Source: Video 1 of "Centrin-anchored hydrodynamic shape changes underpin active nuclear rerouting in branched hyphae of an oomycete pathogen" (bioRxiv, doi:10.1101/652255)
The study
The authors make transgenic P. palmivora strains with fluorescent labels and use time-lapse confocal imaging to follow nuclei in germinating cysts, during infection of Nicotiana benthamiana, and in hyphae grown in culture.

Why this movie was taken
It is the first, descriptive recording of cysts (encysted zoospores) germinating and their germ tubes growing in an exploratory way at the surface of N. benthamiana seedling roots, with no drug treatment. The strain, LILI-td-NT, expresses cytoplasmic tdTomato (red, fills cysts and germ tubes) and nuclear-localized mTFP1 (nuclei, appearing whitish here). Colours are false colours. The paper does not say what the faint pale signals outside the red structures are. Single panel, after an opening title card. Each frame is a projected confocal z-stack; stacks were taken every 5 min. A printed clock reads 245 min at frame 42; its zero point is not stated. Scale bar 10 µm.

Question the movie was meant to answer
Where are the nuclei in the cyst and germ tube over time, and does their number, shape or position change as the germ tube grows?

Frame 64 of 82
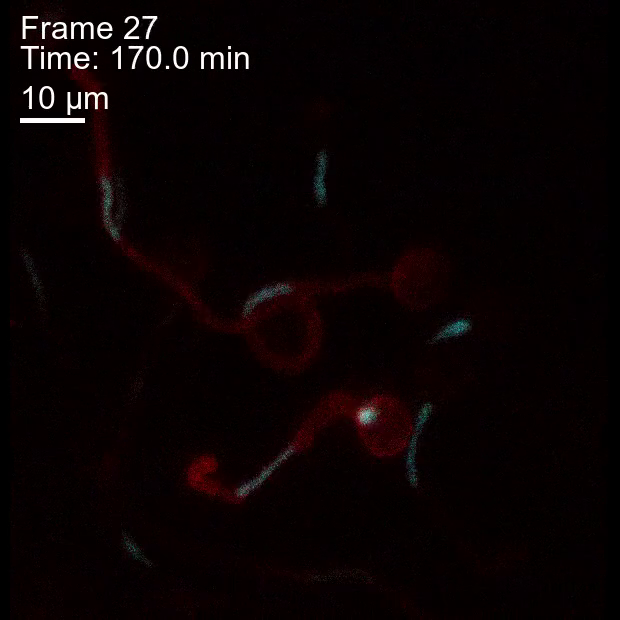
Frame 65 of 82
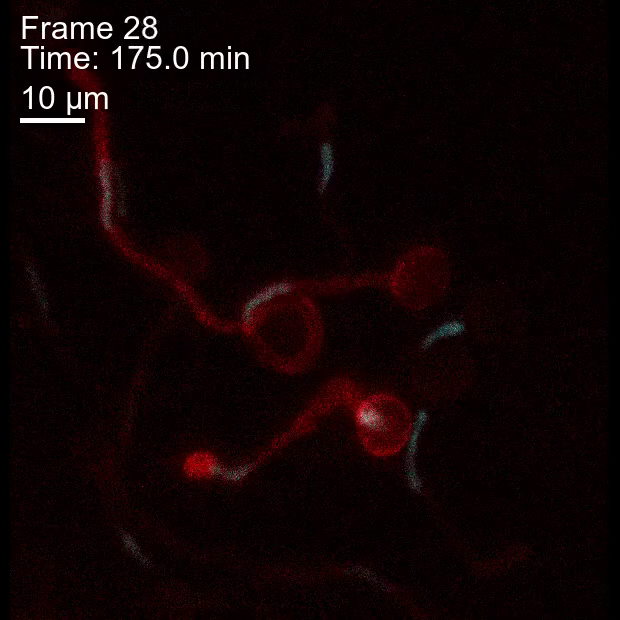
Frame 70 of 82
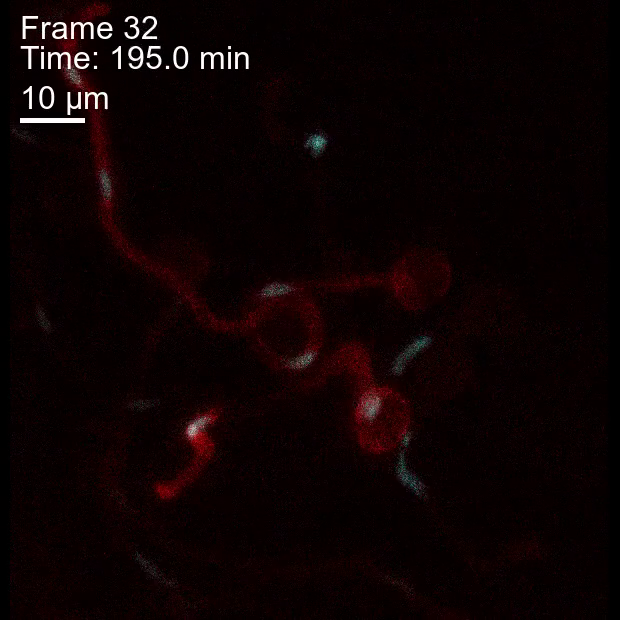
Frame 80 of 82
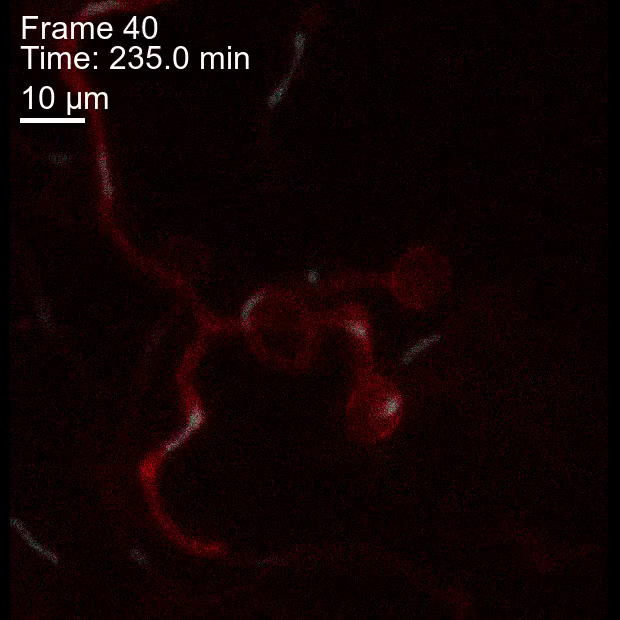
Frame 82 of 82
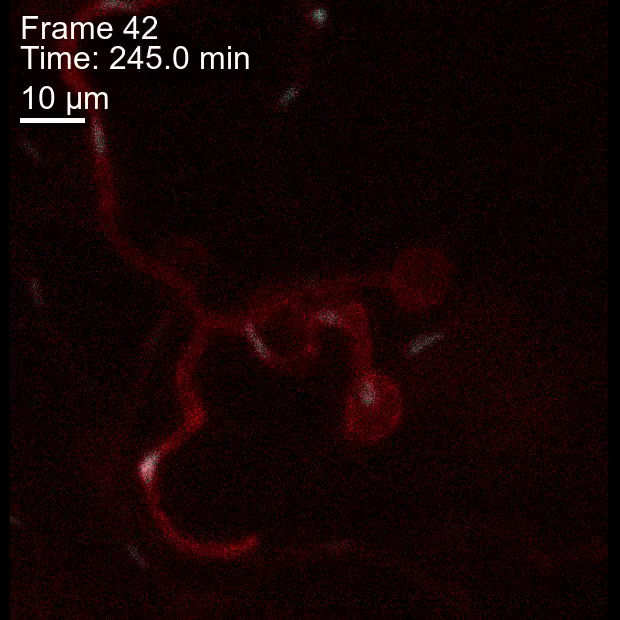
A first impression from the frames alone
An already built germ tube is lifted and swept sideways, as if buckling between cyst and tip. Seen: at 175 min the tube arches slightly out of the cyst and runs obliquely back to the bulb. By 195-205 min its base points straight out toward the looping germling and its middle is hardly visible. From 225 min the middle is visible again, lying across the loop, displaced by roughly 15-20 µm, while cyst and distal bend have moved much less. The projected path from cyst to old bulb looks longer than before. Known: a tip-growing tube should lay down wall that then stays where it is. Inference: the tip may be stuck to or pushing on the root while the cyst is loosely held, so compression bows the tube out of the imaged volume and over the neighbour. Other options are cyst rotation, root movement, an earlier tilt in z that hid length, or elongation behind the apex. The notes explain the fading by focus but not this movement. Such buckling would reveal adhesion and pushing force without a force sensor.

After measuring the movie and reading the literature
A built germ tube swings sideways in one piece
In two of the three germlings that could be followed on a plant root, an already built stretch of Phytophthora germ tube moved sideways by about 11 to 20 µm while a neighbouring cell stayed still; what pushes it was not tested.

A tip-growing tube normally leaves its wall where it was laid down. In two of three traceable germlings here it does not. What moves them is untested: the movie holds only projections, so 3D length and force cannot be measured, and the test I could run on tip stalling came out partly against buckling.

The short germling's tube points left from its cyst until about 145 min. Its base then turns almost straight up: 175° at 140 min, 136° at 175, 113° at 195, 96° at 220, supported by a second automatic measure. The middle fades to a quarter of the cyst's brightness and returns about 20 µm away, while the cyst shifts about 5 µm. The looping neighbour's cyst moves no more than 0.3 µm, ruling out stage or root drift. The faint left germling keeps its old tube still for an hour, then bows about 11.5 µm by 155 min. The looping germling's older tube stays put by eye. In Movie 2B the one germling does not move relative to the root.

Backward feeding of new length into a weakly attached tube is my first choice, at about 40%. For it: at 195-210 min the short germling's tip hardly advances while the kink behind it retreats and the base keeps turning, and the swing nearly stops once the tip runs on. Against it: the fastest swing, at 170-180 min, comes before that stall; the cyst-to-kink distance barely shortens; and the second tube bows while its tip advances at roughly 0.6 µm/min. Rolling of a loosely held, curved germling is almost as likely (about 35%), because the distal hook flips from up to down in the same ten minutes. Contact with neighbours is possible: bright-field stills show a hypha beside the short cyst, and another tube crosses the second germling as it starts to bow.

The first reader is right about the event, late about its start, and only partly supported on buckling. The authors describe nuclei and do not mention the displacement, although Fig. 1A, C and D picture it. Their germlings sit in water under a coverslip, so loose attachment is unsurprising. The nearest paper opened shows Candida filaments buckling and pushing the mother cell back; hyphae pushing off walls are also known. What remains is a small, new example in two oomycete germlings on a root. A practical caution follows for this movie: a nuclear path in fixed image coordinates can include movement of the tube itself.

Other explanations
1. Rolling or rotation of a loosely held, three-dimensionally curved germling, little compression (about 35%). FOR: distal hook points up at 170 min, is an end-on blob at 175, points down at 180; this fits the fastest turning of the base; projected length can rise when a tilted tube flattens; needs no tip stall. AGAINST: the proximal bend does not change side, so a single rigid roll is insufficient; the hook could partly be new growth; source of torque unknown.
2. Pushing, dragging or adhesion by a neighbouring hypha (about 15%). FOR: bright field shows a neighbour's tube growing past the short cyst at 1h30-1h40, and the base comes to rest alongside it. AGAINST: it was there about an hour before the fast swing and does not visibly sweep. For the second germling, crossing by the looping germling's new tube at 100-110 min coincides with onset of bowing, so contact is a live option there; not tested.
3. Real elongation behind the apex (under 5%). FOR: longer projected path. AGAINST: a small bump stays about 17-18 µm from the cyst centre (read by hand).
4. Stage or whole-root movement (under 1%): excluded by the looping cyst.
5. Middle segment from another germling (about 2%): followed at nearly every 5-min step, though faint at 200-210 min.

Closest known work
Nearest: PMC7488538 (opened). Candida albicans filaments buckle when growing into or confined by silicone, and the round mother cell is pushed back. Same: an already built filament bends and the spore end shifts because of growth. Differs: a fungus in engineered elastomer with demonstrated resistance. Left as new: the displacement in 2 of 3 oomycete germlings on a living root, cause untested.
PMC10964749 (opened): mycorrhizal hyphae that reach walls keep growing, bend and gradually push themselves off. Differs: organism and device.
PMC9187236 (opened): Phytophthora infestans germ tubes adhere and press into silicone or glass over tens of minutes. Same: germinated Phytophthora cysts, adhesion and pushing. Differs: measures substrate deformation; passages read do not report a swinging tube.
PMC12886323 (abstract only): root hairs growing against an elastic obstacle until buckling.
Searches in checks returned no paper on whole-tube swinging of oomycete germlings on roots.

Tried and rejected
Tip-stall as a general trigger: rejected, since the second germling bows with a freely advancing tip and the first swings fastest before its clearest stall. Two-ended compression: not shown, chord nearly constant. Stage or root drift: rejected. One rigid roll: insufficient alone, proximal bend does not flip. True lengthening: not testable without z and with uncertain bend identity. Measurement failures: cyst fit in the first frames, loop-centre tracking, ring angle at 245 min and second-germling ridge rows below y=350 were not used. Tip and kink positions are hand readings of gridded images, about +/-5 px.

